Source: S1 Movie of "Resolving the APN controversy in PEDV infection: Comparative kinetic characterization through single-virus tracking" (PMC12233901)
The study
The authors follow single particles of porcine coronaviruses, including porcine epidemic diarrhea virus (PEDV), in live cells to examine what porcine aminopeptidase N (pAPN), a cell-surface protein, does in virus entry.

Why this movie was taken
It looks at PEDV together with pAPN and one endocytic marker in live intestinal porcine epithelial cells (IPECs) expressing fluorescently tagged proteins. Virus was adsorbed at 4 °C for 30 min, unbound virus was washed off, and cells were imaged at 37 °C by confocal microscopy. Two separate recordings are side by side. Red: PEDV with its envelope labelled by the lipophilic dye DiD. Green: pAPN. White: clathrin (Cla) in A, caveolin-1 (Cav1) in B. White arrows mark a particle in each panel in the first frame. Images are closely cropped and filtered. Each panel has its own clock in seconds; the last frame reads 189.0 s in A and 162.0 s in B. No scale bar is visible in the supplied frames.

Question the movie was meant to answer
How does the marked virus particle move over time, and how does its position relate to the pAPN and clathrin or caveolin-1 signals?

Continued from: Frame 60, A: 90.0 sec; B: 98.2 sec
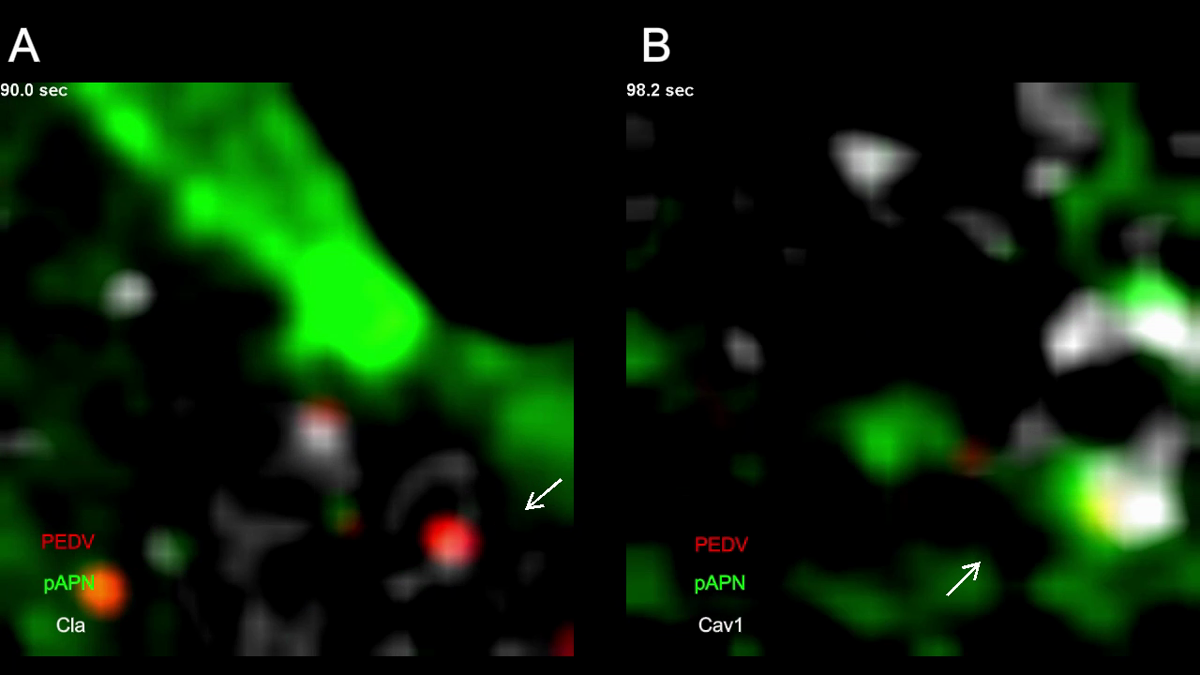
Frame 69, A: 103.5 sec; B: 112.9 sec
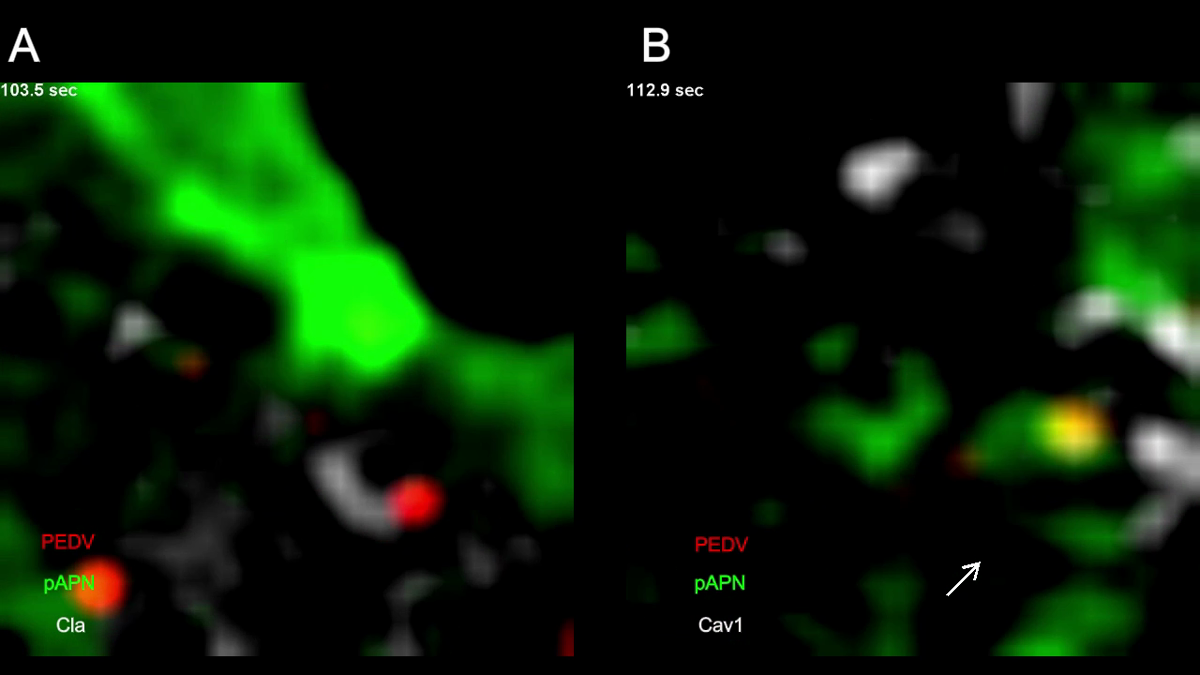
The caveolin-1-cell virion starts to travel with both pAPN and Cav1 on it. By 103.1 s Cav1 has dimmed but still overlaps about a third of the core, with pAPN over the particle. At 108.0 s the virion has moved about two-thirds of a diameter and bright Cav1 covers nearly all of it at its new position. By 112.9 s it has moved about half a diameter farther, and bright Cav1 lies across a clear gap, with only a faint trace left in the core. The smaller DiD spot barely moves, so this is real displacement. pAPN follows it, the strongest evidence here that virus and pAPN share one mobile membrane, either a surface patch or a vesicle. Cav1 had overlapped the virion for about 39 s, through the first step of travel, much longer than a passing touch; whether it moved along or was met again on the way, 4.9 s samples cannot tell.

In the clathrin cell, the marked virion jumps about one diameter by 94.5 s and its core is already free of clathrin, favouring a passing structure over a new coat. It then shifts back and forth by about half a diameter, without visible pAPN, ending against the tip of a curved clathrin structure. The second virion stays put and keeps some pAPN.

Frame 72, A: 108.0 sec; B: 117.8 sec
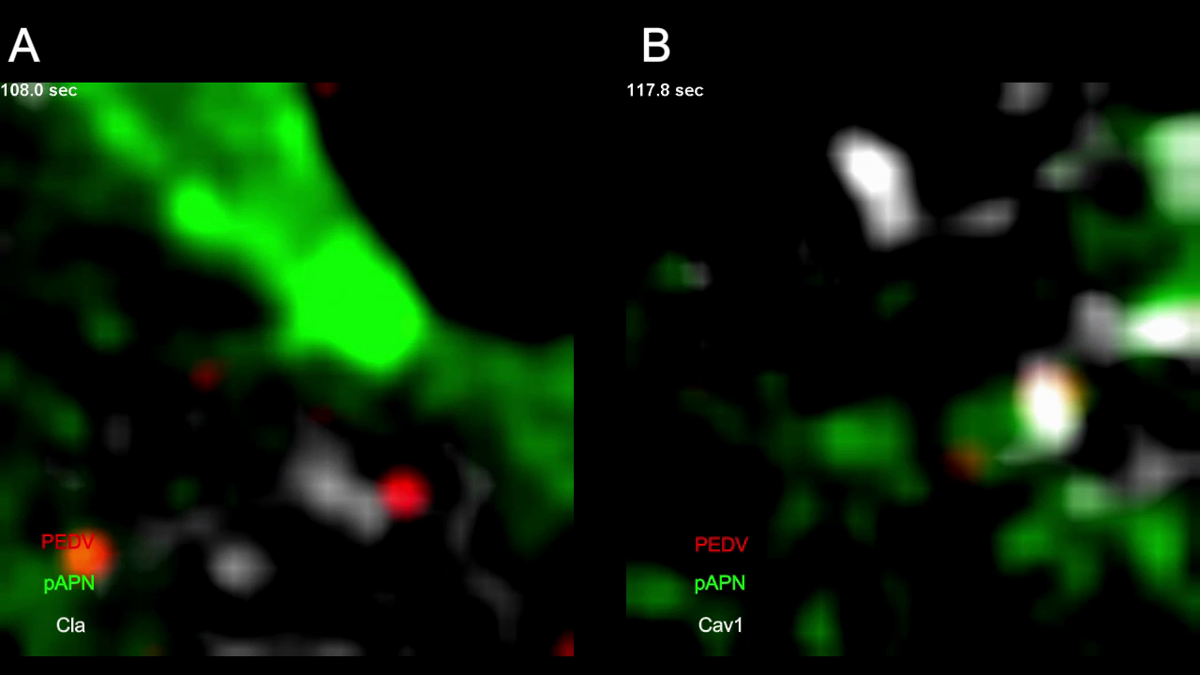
In the caveolin-1 cell, Cav1 is back on the virion after one 4.9 s sample, and this is the most complete overlap so far. A compact, bright Cav1 structure is now centred on the particle, leaving DiD and pAPN visible mainly as a rim, where bright Cav1 had stood across a gap at 112.9 s. The virion has also moved a little over half a diameter in the same direction as its last two steps, while the smaller DiD spot stays put with some pAPN. Cav1 centred on the virion at two places along its path would fit a shared moving membrane, as caveolar capture would require; carriers met twice, or Cav1 dropping out of focus in between, would fit too. Cav1 also brightens away from the virus, so part of the gain may be focal.

The clathrin-cell virion drifts about a quarter of a diameter, without visible pAPN. Clathrin stays against one side as its curve straightens, a slightly longer contact but not a coat. The second virion moves farther and keeps its pAPN.

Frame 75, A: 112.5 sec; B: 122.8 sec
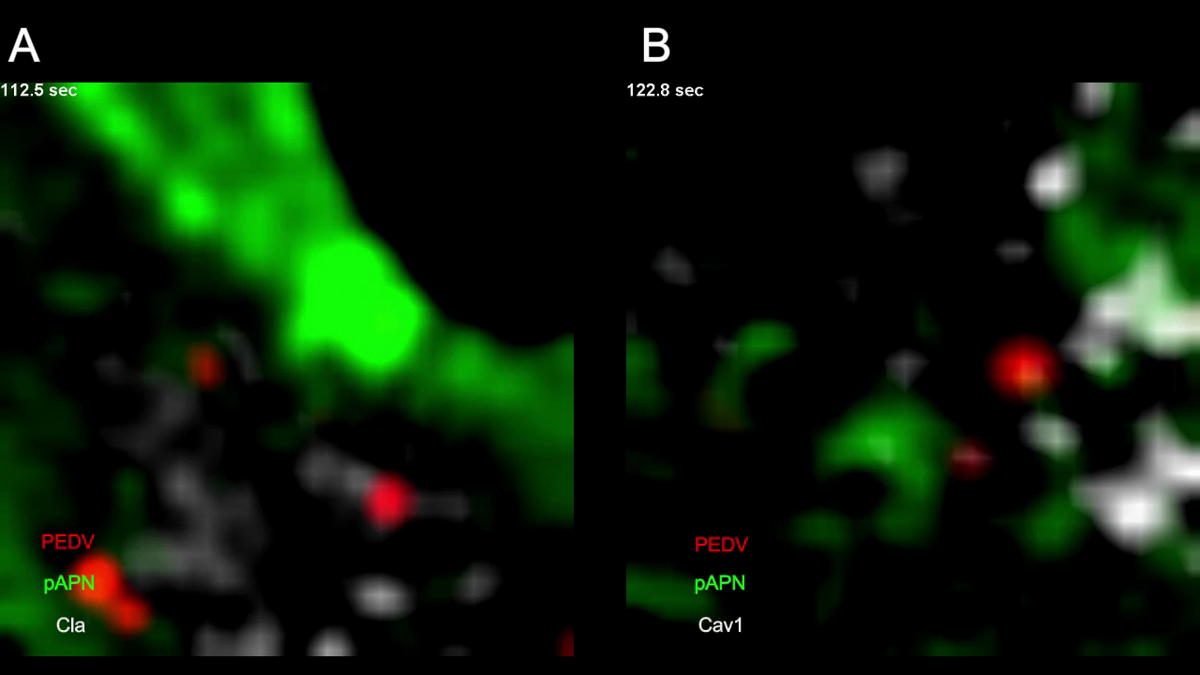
The caveolin-1-cell virion loses both partners within 4.9 s while it keeps travelling. Cav1 is all but gone from the particle, leaving DiD exposed with only a little pAPN near its lower edge, and the pAPN patch between it and the smaller DiD spot has vanished. The Cav1 overlap had lasted most of about 50 s, so this ends an extended association rather than one brief touch. In earlier PEDV tracking in Vero cells, Cav1 did not fall when virions entered by caveolae (PMC8092227), so the loss does not match that pattern. It also weakens my inference that virus and pAPN share one mobile membrane. The virion may have pulled away from a pAPN- and Cav1-bearing domain, or that membrane may have dropped out of focus, though DiD itself stays bright. The virion moves about two-thirds of a diameter on the same course; the smaller spot, now with a trace of Cav1 instead of pAPN, stays put.

The clathrin-cell virion moves about a third of a diameter toward the clathrin structure, which now flanks it on two sides. Contact has lasted about 9 s, possibly a tether or an early coat, but clathrin does not enclose it. The second virion shows less pAPN and has a smaller DiD spot attached, perhaps a newly arrived neighbour.

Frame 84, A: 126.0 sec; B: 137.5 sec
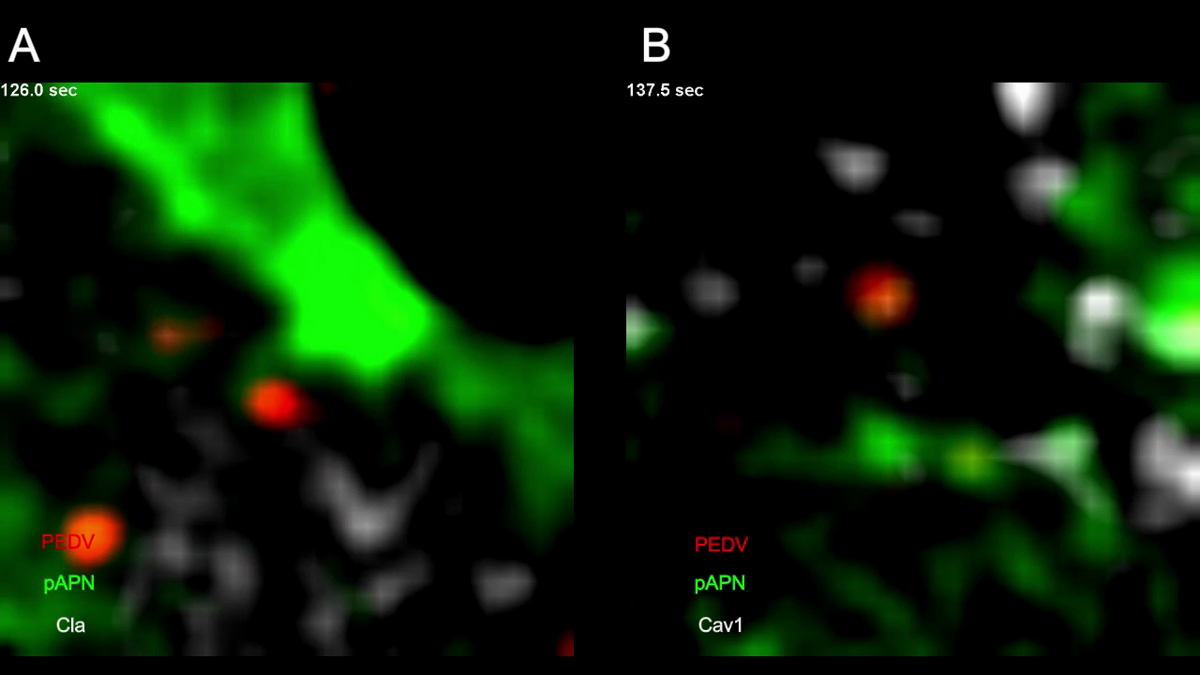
The caveolin-1-cell virion keeps travelling on the course it has held since about 103 s, and now speeds up. It covers about two and a half diameters in 14.7 s, in steps of roughly two-thirds to just over one diameter, away from the Cav1-rich area, while the smaller DiD spot stays fixed. Transport of a vesicle along the cytoskeleton would fit, as would directed sliding on the surface. Because the movement began while the pAPN patch was still around the virion, loss of the patch did not start it, although the virion moves faster afterwards. pAPN covers much of it at 127.7 s, is nearly gone at 132.6 s, then partly returns at 137.5 s with no pAPN structure visible around it. That partly revives the idea that pAPN travels with this virion, despite the dips. Cav1 overlaps one edge at 127.7 s and lies faintly within one side at 132.6 s, then is lost, far weaker than before the virion sped up.

The clathrin-cell virion leaves the structure flanking it. Contact persists at 117.0 s, then the virion jumps about two diameters toward the pAPN band by 121.5 s, landing beside the faint DiD spot that has stayed there from the start, and slows, gaining slight pAPN by 126.0 s. The clathrin stays behind, which argues against the early coat I suggested. The second virion regains strong pAPN.

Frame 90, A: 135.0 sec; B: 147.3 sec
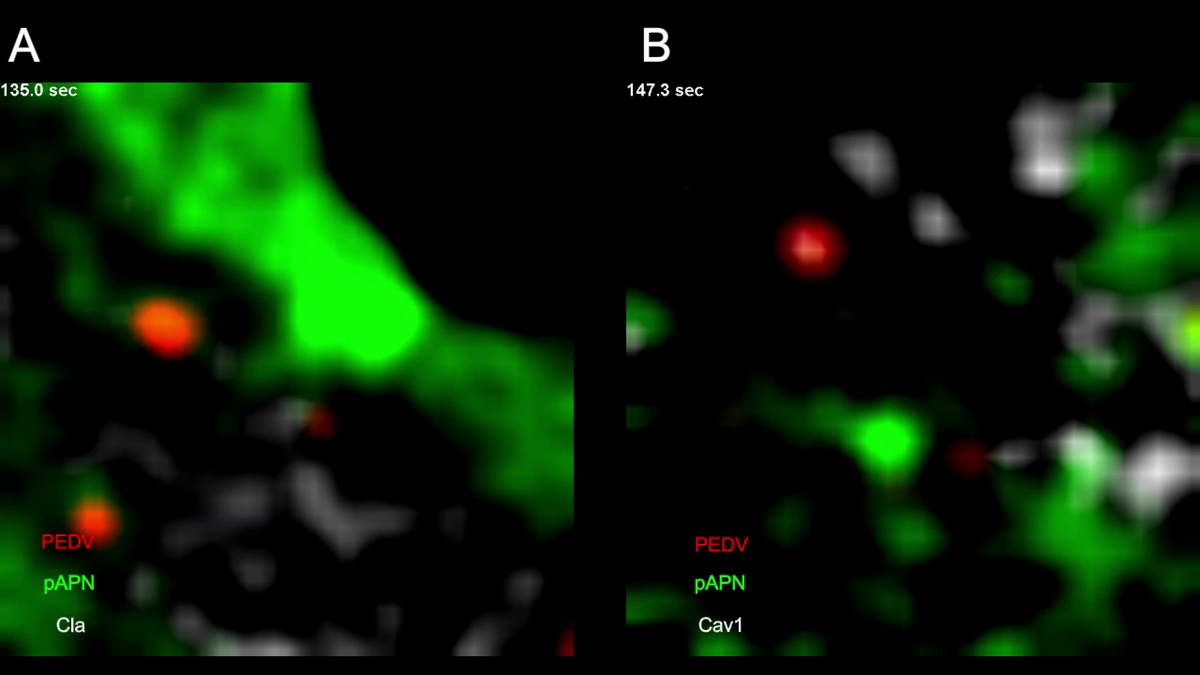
The caveolin-1-cell virion nears the end of its run, again with a faint Cav1 signal on it. It covers about one diameter in the same direction by 142.4 s, then only about a third by 147.3 s, so the whole run since 103 s has carried it about six diameters. Slowing would fit a vesicle pausing on its track or a virion becoming confined again. Cav1 marks its lower edge, then its core looks pale, which is weak Cav1 with essentially no pAPN. No large Cav1 structure touches it now, so this may be Cav1 on its own membrane, but two weak samples do not establish capture. The smaller DiD spot stays put, trading pAPN for Cav1, then losing most of both.

In the clathrin cell, a bright pAPN-positive virion appears about two diameters away by 130.5 s, beside or over a faint DiD spot. The marked virion is gone from its old position, where only the long-standing faint spot near the band remains, and the jump matches its previous one in size, so it probably moved. The faint spot brightening as the virion left focus would look similar. No clathrin coat accompanies it. Another DiD particle shows briefly at the edge of the cropped area at 130.5 s.

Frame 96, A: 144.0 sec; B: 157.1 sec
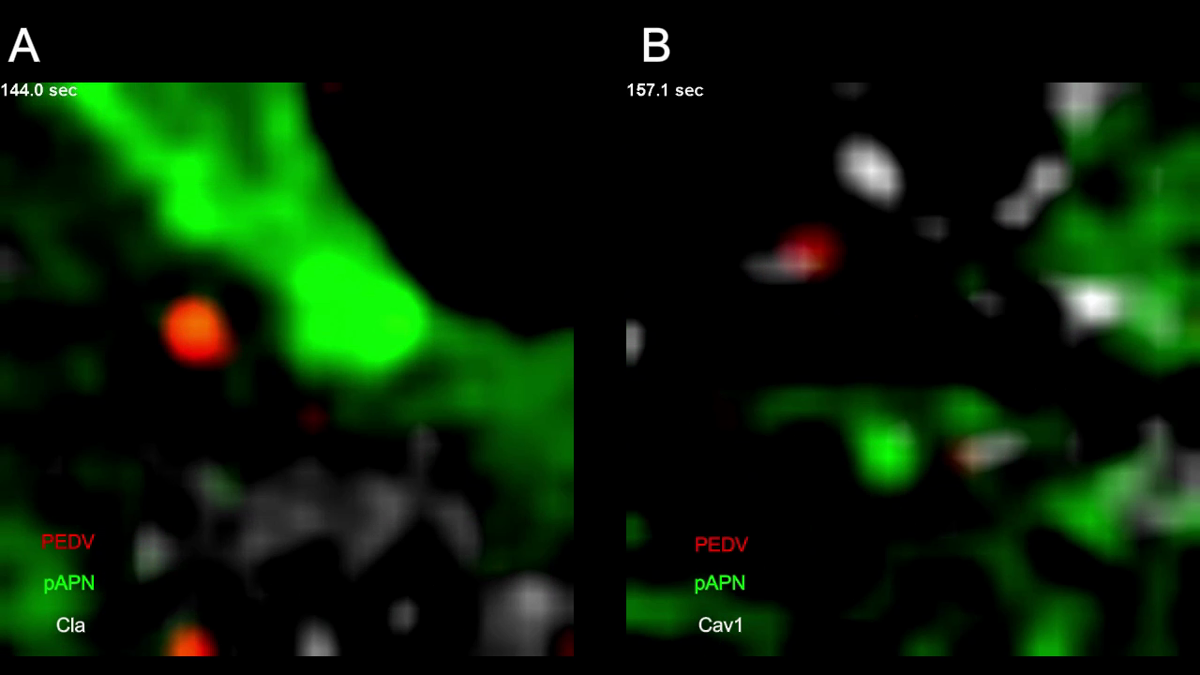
In the caveolin-1 cell, the virion's run has ended: it stays within about a fifth of a diameter for two samples, as a vesicle paused on its track or a newly confined virion would. The faint Cav1 in its core has become a separate small structure overlapping one side at 152.2 s, then stretching outward by 157.1 s. This weakens my suggestion that Cav1 belongs to the virion's own membrane and favours another docking contact. No pAPN is visible in this virion, so Cav1 contact does not need detectable pAPN there. The smaller DiD spot, by contrast, gains both markers at 157.1 s.

In the clathrin cell, the probable marked virion creeps about half a diameter toward the pAPN band, keeping pAPN; clathrin touches its lower edge only at 139.5 s. Its DiD signal and outline grow beyond those of the virion before its jump, as expected if it now overlaps the faint DiD spot it landed on. The second virion moves about one diameter away from the band by 139.5 s, still pAPN-positive and touching clathrin. At 144.0 s it is gone, and a pAPN-positive particle about two diameters away is cut by the edge of the cropped area. That could be the second virion moving on, as a vesicle or along the surface, or the separate particle seen at this edge at 130.5 s.

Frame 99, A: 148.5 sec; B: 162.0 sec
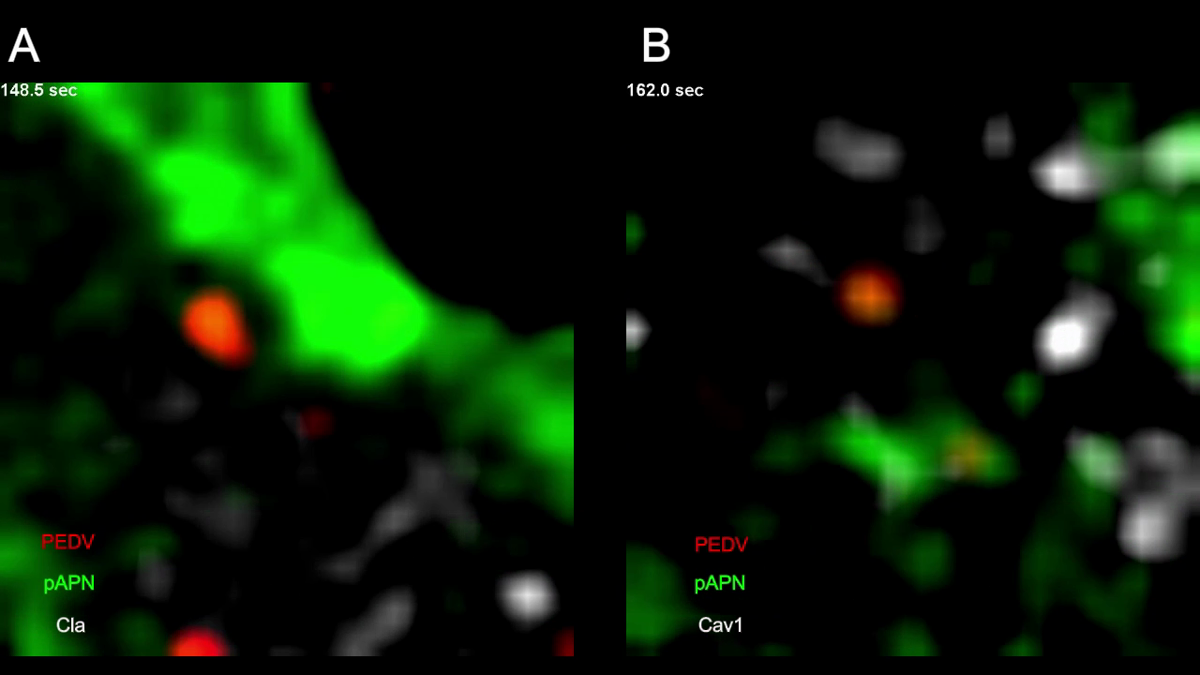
In the caveolin-1 cell, the virion leaves its pause by reversing, so the stop I described was not the end of its travel. It moves a little over one diameter in 4.9 s, back toward the Cav1-rich area. A vesicle switching direction on its track would fit, as known for cargo carried by opposing motors, but a virion loosely held on the surface could also hop back. pAPN reappears in its core with no pAPN structure around it, again suggesting that some pAPN shares the virion's membrane. Cav1 stays near the old position, confirming another brief contact. The smaller DiD spot stays put inside a pAPN patch and loses most of its Cav1. This recording ends here with the virion free of Cav1.

In the clathrin cell, the probable marked virion creeps about a third of a diameter toward the pAPN band, elongating and keeping pAPN over most of its body, without clathrin. The particle at the edge of the cropped area hardly moves and shows little pAPN in the part still visible.

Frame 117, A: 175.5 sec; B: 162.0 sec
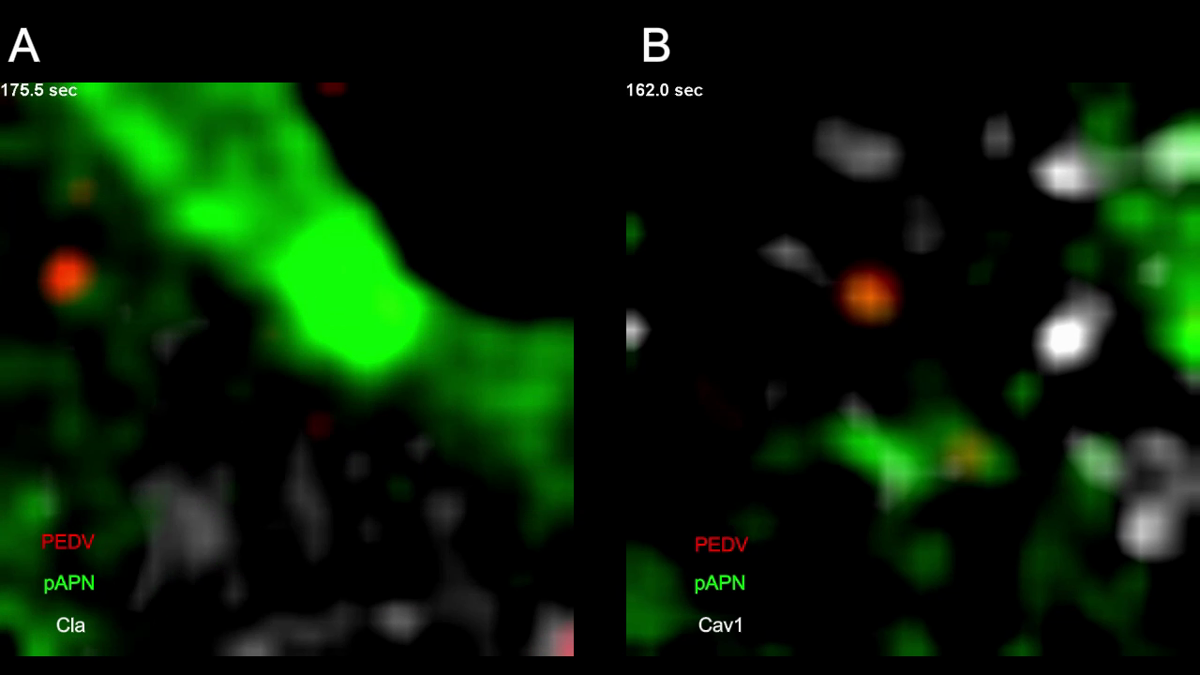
In the clathrin cell, the probable marked virion reverses its creep toward the pAPN band and travels away from its brightest patch, covering close to three diameters. It moves slowly until 157.5 s, speeds up to about one and a half diameters between 162.0 and 166.5 s, then nearly stops. Most of the path runs along the band, with a smaller inward component, so a vesicle on a cytoskeletal track is plausible, but sliding along the plasma membrane is not excluded.

pAPN dips in the virion at 162.0 s, fills it again by 166.5 s when it is well clear of the band, and remains in its core at 175.5 s. This supports pAPN sharing the virion's membrane rather than merely lying beneath it. Clathrin comes near but never encloses it, so this run needs no visible coat. The virion also rounds up from an elongated, briefly notched shape, and its DiD signal falls back to about that of the virion before its jump at 130.5 s, perhaps as two DiD-bearing objects separated or aligned.

The particle at the crop's edge is gone by 153.0 s, having left the cropped area or focus. The caveolin-1 recording has ended, so its image is simply held.

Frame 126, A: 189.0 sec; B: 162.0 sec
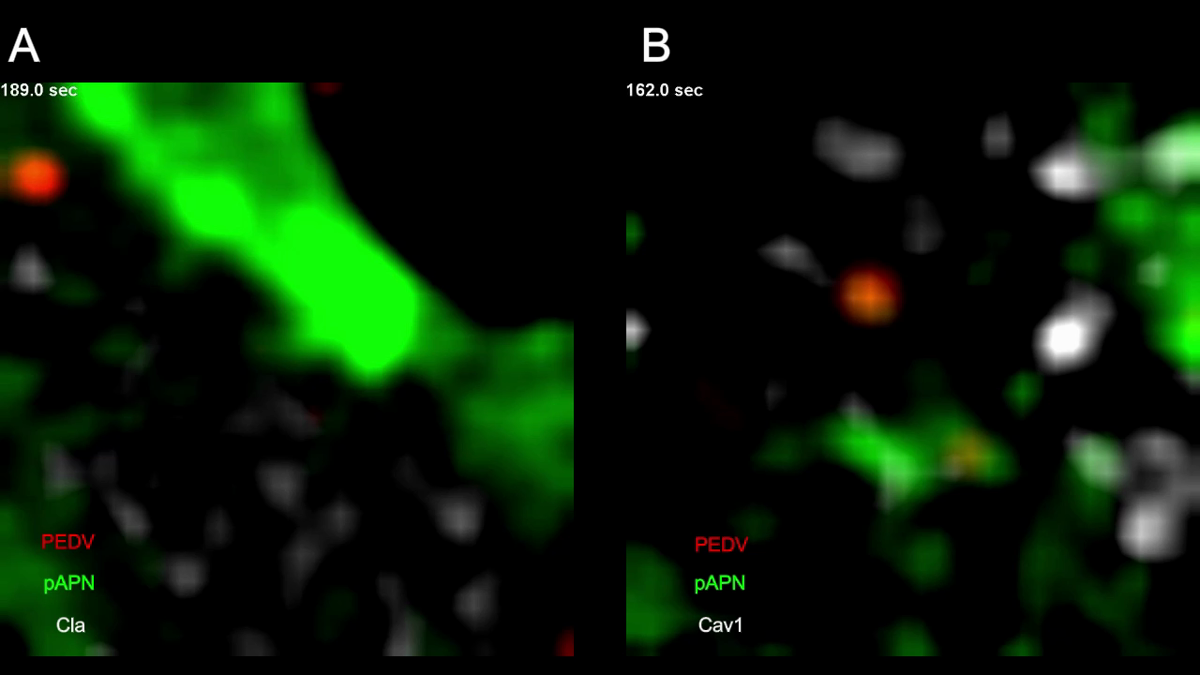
In the clathrin cell, the probable marked virion runs again after a brief reversal, carrying pAPN with it. It backs up just under one diameter by 180.0 s, then covers nearly three diameters in 9 s, mostly parallel to the pAPN band. A vesicle on a cytoskeletal track would produce this back-step and run, but fast sliding on the surface remains possible, and the path gives little sign of deeper entry.

pAPN stays in the virion's core while the band remains a clear gap away, strengthening the case that they share a membrane. Clathrin touches one side at 180.0 s and another at 184.5 s; by 189.0 s the nearest structure lies well behind, so no lasting coat travels with the virion. A faint DiD spot disappears near this path, so joining or focal loss is possible.

Overall, early clathrin overlap gives way to motion without a visible coat. In the held recording, Cav1 overlap builds up at a pAPN-rich site, persists through most of about 50 s and the first steps of travel, then is lost. pAPN accompanies the clathrin-cell virion intermittently and the other almost continuously until about 118 s; neither recording proves binding or internalisation.

